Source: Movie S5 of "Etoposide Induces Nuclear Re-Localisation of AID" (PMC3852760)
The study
The authors treat cultured mouse NIH/3T3 fibroblasts with etoposide, a topoisomerase II inhibitor that causes DNA double strand breaks, then remove the drug. They study where in the cell the DNA-mutating enzyme AID is found. AID is known to shuttle between cytoplasm and nucleus.

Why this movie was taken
It adds a nuclear reference to the live imaging of AID. Cells were transiently co-transfected with GFP-tagged AID (green, shows where AID is) and a nuclear-localised red fluorescent protein (red, marks the nucleus); overlap of the two looks yellow to orange. Single merged panel, live fluorescence imaging with a 40x oil objective, one image every 10 min. The clock reads hours:minutes, 00:00 to 08:30. According to the caption of Movie S1, which this one follows, filming starts when 200 µM etoposide is added; the drug is washed out after 2 hours, so at about 02:00. No scale bar is given.

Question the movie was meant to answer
Where is AID relative to the nucleus during and after etoposide treatment, and does this change over time?

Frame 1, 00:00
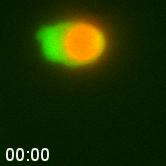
This NIH/3T3 fibroblast holds most of its AID-GFP in the cytoplasm as etoposide is added, the expected resting state for a protein whose export and retention outweigh its import. AID-GFP is strongest in a cytoplasmic mass on one side of the round nucleus, which the nuclear reporter marks, and only a thin AID-rich rim skirts the rest. The nucleus lies off-centre in a compact, poorly spread cell.

AID deaminates cytosine in DNA, diversifying antibody genes in B cells but threatening the genome elsewhere. Other work shows that it enters the nucleus through an import signal, leaves by CRM1-dependent export, is anchored in the cytoplasm, and is degraded faster in the nucleus. Its location is therefore a moving balance that a modest change in any step could shift.

Etoposide traps topoisomerase II on cut DNA, producing double strand breaks; the experiment asks whether that damage, and then drug removal at about 02:00, tips the balance toward the nucleus. Some AID-GFP signal overlaps the nuclear reporter already. This may be a small nuclear pool, but cytoplasm above and below the nucleus could contribute in a blurred image, so the useful measure will be how the nuclear signal changes against the neighbouring cytoplasm.

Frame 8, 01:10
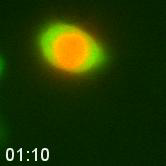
After 70 minutes in etoposide, the cell still keeps most of its AID-GFP in the cytoplasm; what has changed most is where the cytoplasm lies. A small AID-containing protrusion appears opposite the main mass at 00:10 and is largely gone at 00:20. By 00:30 a broader lobe occupies that side, and by 01:10 the cytoplasm forms a compact oval around a more central nucleus. Actomyosin-driven protrusion and contraction probably reshape the cell, carrying AID along with the cytoplasm.

The AID signal over the nucleus fluctuates without a net rise, so import has not visibly overtaken export and retention. At 00:30 the nucleus stands out as the clearest AID-poor disc, with about a third less AID signal than at 00:00, while the nuclear edge is sharpest. That suggests much of the overlap at other times is blurred cytoplasm above and below the nucleus. The reporter stays concentrated in a round nucleus, arguing against wholesale loss of the nuclear barrier. From about 00:40 a faint reporter signal begins to outline the cytoplasm; in a compact cell, nuclear glow could produce much of this.

Double strand breaks probably already exist: in transformed human fibroblasts given a similar etoposide dose they peak by 40 minutes, while H2AX phosphorylation keeps building for over two hours [PMC2689654]. This movie does not report either. If breaks are present, they have not rapidly moved AID's bulk into the nucleus.

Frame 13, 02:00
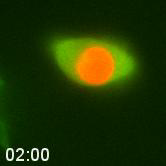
By the end of etoposide treatment the cell still holds AID-GFP mostly in the cytoplasm, but its nuclear reporter has begun to appear there too. At 02:00 the reporter fills both cytoplasmic lobes and follows the cell's outline. At 00:30, when the cell was similarly spread and the nuclear edge similarly sharp, it did so only weakly. Its cytoplasmic signal is now roughly four times higher. Nuclear confinement of the reporter is therefore weakening while the drug is still on, through a leakier barrier or poorer import. The rise is gradual and clear by 01:50 to 02:00, so it does not look like one sudden rupture.

The cell also changes from rounded to spread. It stays a compact oval until about 01:40, extends a cytoplasmic corner by 01:50, and has broad AID-containing lobes on both sides of the nucleus by 02:00. Actin-driven protrusion with renewed adhesion probably drives this, so two hours of drug has not stopped the cell remodelling.

The AID signal over the nucleus is strongest around 01:20 to 01:30, when the cell is compact, and weakest at 02:00. That supports the suspicion that much of the overlap came from cytoplasm above and below the nucleus, which thins as the cell flattens; sharper focus at 02:00 probably helps. The brightest cytoplasm is slightly dimmer, but total AID signal in the cell is steady, so spreading explains it better than loss of AID. Washout starts with no visible nuclear build-up of AID.

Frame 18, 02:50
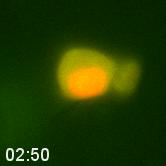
The cell loses the remaining separation of its two reporters in the 50 minutes after washout, and AID is no longer excluded from the nucleus. It retracts both lobes by 02:10 and rounds up by 02:20. The nuclear reporter, already detectable in the cytoplasm at 02:00, now fills it: its signal relative to AID about doubles. AID-GFP over the nucleus meanwhile reaches the level of the surrounding cytoplasm.

This levelling comes from both sides. AID over the nucleus recovers from its 02:00 low, but only to about the level seen in the compact cell at 01:20 to 01:30, while the cytoplasm has dimmed since then. Rounding and blur can explain part of it. They cannot explain the dim lobe that emerges beside the nucleus at 02:50, which carries both proteins well away from it and favours real escape of the reporter.

A leaky nuclear envelope or pore barrier would let both proteins mix, as could a general failure of nuclear import for the reporter; regulated AID import alone would not release it. In other cells envelope ruptures usually reseal within 10 to 15 minutes [PMC13761373], so this progressive loss fits a lasting or repeated defect better than one brief rupture. Early apoptotic signalling can make nuclei leaky before caspases act [PMC7184752], but nothing here reports it. The nucleus, now oval and against the cell edge, still concentrates the reporter, so complete envelope breakdown, as in mitosis, is unlikely. The lobe is probably a bleb or a renewed protrusion.

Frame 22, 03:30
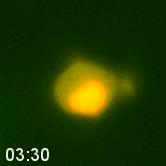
The nucleus now accumulates AID. Over these 40 minutes AID-GFP rises steadily in the region marked by the nuclear reporter while the surrounding cytoplasm dims slightly, so by 03:30 the nuclear signal clearly exceeds the cytoplasmic one. That opposite movement suggests redistribution rather than new synthesis, and the cell's bulk is no rounder than at 02:50, so overlying cytoplasm is a weaker explanation than it was at 01:20.

This revises the 02:50 reading: a leaky envelope could level AID between compartments, but not concentrate it in the nucleus. Net import, weakened CRM1 export, lost cytoplasmic anchoring or binding to chromatin could do so; a thicker, more compact nucleus might add some signal. The reporter remains partly cytoplasmic, so a limited leak or impaired reporter import may coexist. AID fills the nucleus without resolvable foci, so nothing here shows it at break sites.

The cell stays mobile at its edge: the side lobe merges into a corner at 03:00, reappears as a knob at 03:10, then fades, probably through blebbing or protrusion and retraction.

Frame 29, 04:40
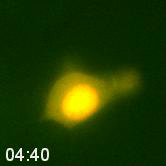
The nucleus keeps gaining AID, and by 04:40, over two and a half hours after washout, it is the cell's dominant AID compartment. The AID-GFP rise is gradual, and from about 04:20 the nuclear centre starts to reach the display limit, so a plateau cannot be judged. The cytoplasm retains some AID but dims by a further tenth or so. Total AID signal in the cell hardly changes, so movement from cytoplasm to nucleus still explains the gain better than new synthesis.

The cell is also re-extending: a process forms by 03:50 and lengthens into a blunt-ended arm, and a pointed corner grows opposite it by 04:40. At 02:00, such spreading lowered the AID signal over the nucleus; now the signal climbs, so overlying cytoplasm cannot easily explain it. Slight nuclear compaction could add some brightness. Sustained import exceeding export, or retention inside, probably drives the accumulation, but the movie cannot separate them.

This renewed protrusion weakens the early apoptosis suggested at 02:50. The reporter stays throughout the cytoplasm and arm, and its level relative to AID there peaks around 04:00 to 04:20, so nuclear confinement of the reporter is at its poorest while AID concentrates in the nucleus. AID accumulation therefore does not need a fully tight barrier, which makes binding inside the nucleus one plausible means of holding it. The nucleus itself stays smooth and strongly concentrates both proteins.

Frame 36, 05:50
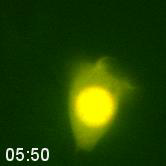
The nucleus remains the cell's dominant AID compartment nearly four hours after washout and still gains AID: the part at the display limit spreads from the centre at 04:40 to most of the nucleus by 05:50. Further gain in the centre is unmeasurable. The reporter in the nucleus has been at the display limit all along, so the two proteins cannot be compared there.

The cytoplasm also changes. AID in it brightens by roughly a fifth, while the reporter does not, so AID rises steadily relative to the reporter, reversing the trend seen before 04:20. The cell's total AID signal grows by about 40 per cent, and by more if the clipped nucleus is allowed for. Redistribution, favoured at 03:30, therefore cannot explain this phase alone: continued synthesis from the plasmid or slower turnover probably adds to nuclear retention. In other cells nuclear AID is degraded faster, and some DNA damage slows that loss, though etoposide did so little in lymphoma lines [PMC4914351]. Reporter bleaching or partial re-import could contribute to the changed ratio.

The cell keeps remodelling. A rounded bulb comes and goes around 04:50, and a bright-rimmed one caps the arm at 05:20, probably blebs or cupped ruffles. By 05:50 the cell has lengthened along a new axis, with a tapered end and a thin curved ruffle, while its oval nucleus has rounded without fragmenting. This active edge argues against terminal apoptosis, though not against stress.

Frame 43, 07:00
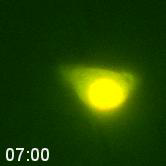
The cell keeps AID concentrated in its nucleus five hours after washout while its cytoplasm becomes steadily richer in AID relative to the reporter, continuing at an even pace the trend of the previous hour. The brightest cytoplasm gains roughly a tenth in AID-GFP as the cell contracts, while the reporter there does not rise. Cytoplasm piling up could brighten both proteins, but not shift their ratio. Continued AID synthesis, some renewed export, or reporter re-import or bleaching could. The cell's total AID signal no longer grows, and dips at the end as the clipped nucleus gets smaller in outline, so new synthesis is less evident than before 05:50. Both nuclear signals are at the display limit, so a modest loss of nuclear AID would be hidden.

The cell also repolarises. Its tail narrows and lengthens until 06:20, shrinks to a stub by 06:30 and is gone by 06:40, probably through adhesion release and actomyosin contraction. By 07:00 the cytoplasm fans out on the opposite side with pointed corners, leaving the nucleus at the former tail side. The nucleus flattens into an oval but stays intact, consistent with mechanical squeezing rather than apoptotic fragmentation.

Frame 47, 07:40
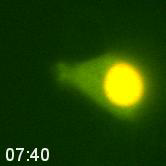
The cell spreads again while its nucleus remains the dominant AID compartment, more than five and a half hours after washout. One cytoplasmic corner disappears by 07:10. The other stays extended and by 07:40 becomes a narrow arm with a splayed tip, probably anchored by adhesions, while cytoplasm broadens on both sides of the nucleus. A round spot poor in both proteins is seen in the arm at 07:30, probably a vacuole or other organelle that excludes them. The nucleus moves away from the arm; its outline is smallest at 07:20, then enlarges and sharpens, probably because it flattens as the cell spreads, though swelling is possible.

The brightest cytoplasm dims by about a fifth in AID, as expected of a thinner layer, and the cytoplasm loses proportionally more reporter, even in the arm. This continues the steady fall in the cytoplasmic reporter relative to AID. Less nuclear blur may explain some of it close to the nucleus; farther out, reporter re-import behind a recovering barrier is more likely, with bleaching still possible. AID does not return en masse to the cytoplasm, so nuclear retention or net import probably persists. A thin reporter-rich nuclear rim could reflect flattening or focus, and saturation still hides modest AID loss.

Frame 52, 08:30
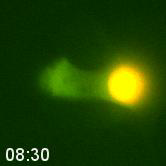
The cell ends the movie with its nucleus still the dominant AID compartment, six and a half hours after washout, while its cytoplasm again carries more AID than reporter. The arm's splayed tip broadens into a lobe by 08:00, narrows at 08:10 and forms a broad AID-rich lobe by 08:20, joined to the cell body by a dimmer bridge, probably through actin-driven protrusion that shifts cytoplasm outward. Rounded spots poor in both proteins, probably vacuoles or organelles, are seen at 08:00 and 08:10 and no longer at 08:20.

The reporter's share of the cytoplasm keeps falling, to less than half its peak at 04:00 and about its level at 02:00, but not to the near absence seen at 00:00. This fits a partly recovered nuclear barrier or import, not a full return. Bleaching of the reporter remains possible, because its nuclear signal is too saturated to serve as a check. The nucleus becomes smaller in outline after 08:00, probably rounding as the cell body narrows. Its broader reporter-rich margin and stronger surrounding glow at 08:30 could mean some AID export, but thickening or defocus is equally plausible, and the saturated centre cannot decide.

In this cell, AID accumulated in the nucleus after washout, not during treatment, and stayed there; without an untreated comparison, the movie cannot assign the cause.

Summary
AID's location reflects a balance of nuclear import, CRM1-dependent export, cytoplasmic retention and faster nuclear degradation, as known from other work [PMC4914351]. This fibroblast kept most AID-GFP in its cytoplasm throughout etoposide treatment (00:00 to 02:00), while rounding and spreading again. The nuclear reporter nevertheless began to escape during treatment: it filled the cytoplasm weakly but clearly by 01:50 to 02:00, rose further after washout and peaked relative to AID around 04:00 to 04:20. Within 50 minutes of washout the cell retracted and rounded, and AID over the nucleus reached the cytoplasmic level. From 02:50 to 04:20 nuclear AID rose while cytoplasmic AID dimmed and the total stayed level, which points to redistribution. By 04:40 the nucleus was the dominant AID compartment, and it remained so to 08:30. Leakage alone cannot concentrate AID there, so net import, reduced export, lost cytoplasmic retention or nuclear binding probably contributed. From about 04:30 to 05:50 total AID signal grew by some 40 per cent, suggesting synthesis or slower turnover as well. From about 04:30 the reporter's share of the cytoplasm fell steadily, ending near its 02:00 level, consistent with partial recovery of barrier or import. The cell kept protruding, retracting and repolarising, with an intact nucleus.

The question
During etoposide AID is mainly cytoplasmic; after washout it becomes mainly nuclear and stays so for hours. The movie answers this clearly for this cell's overall pattern: compare 00:30 and 02:00 with 03:30, 04:40, 07:00 and 08:30. The change persists when the cell spreads, so overlying cytoplasm cannot easily explain it. In a companion movie (Movie S4) a spread cell shows the same shift without rounding. Timing is answered only partly. Blur and rounding complicate 02:10 to 02:50, and companion cells differ: one (Movie S1) loses most visible nuclear exclusion by about 01:50, before washout, another (Movie S2) only by 03:00, so drug removal is probably not required. Amount is limited by saturation of nuclear AID from about 04:20. Cause is not answered: treated cells alone, without an untreated or mock-washed comparison or a damage marker, cannot separate a delayed damage response from drug and handling stress.

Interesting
1. The nuclear reporter began to spread into the cytoplasm before washout and before AID accumulated, built up over two to three hours, and later fell slowly. In other cells single envelope ruptures usually reseal in 10 to 15 minutes [PMC13761373], so a lasting pore defect, repeated ruptures or impaired import fits better. I am fairly sure of the escape, not of its cause. Imaging a cGAS or BAF rupture sensor, with a large inert tracer and a second import cargo, would test it.

2. Total and cytoplasmic AID rose after about 04:40, while nuclear AID stayed high. Continued synthesis or slower turnover could explain the total; some export, reporter re-import or bleaching could contribute to the changing cytoplasmic ratio. My confidence in any one is low. Unsaturated separate channels, cycloheximide, leptomycin B and photoconvertible AID would distinguish them.

3. The delay between drug addition and AID relocation may follow damage signalling. In transformed human fibroblasts given a similar etoposide dose, breaks peak by 40 minutes but H2AX phosphorylation builds for over two hours [PMC2689654]. Yet etoposide barely moved AID in lymphoma lines [PMC4914351], so the response may depend on cell type or dose. The link is speculative. Mock washout, continuous etoposide and a live break marker such as 53BP1, across many cells, would test it against the alternative that retraction or medium-change stress triggers relocation.

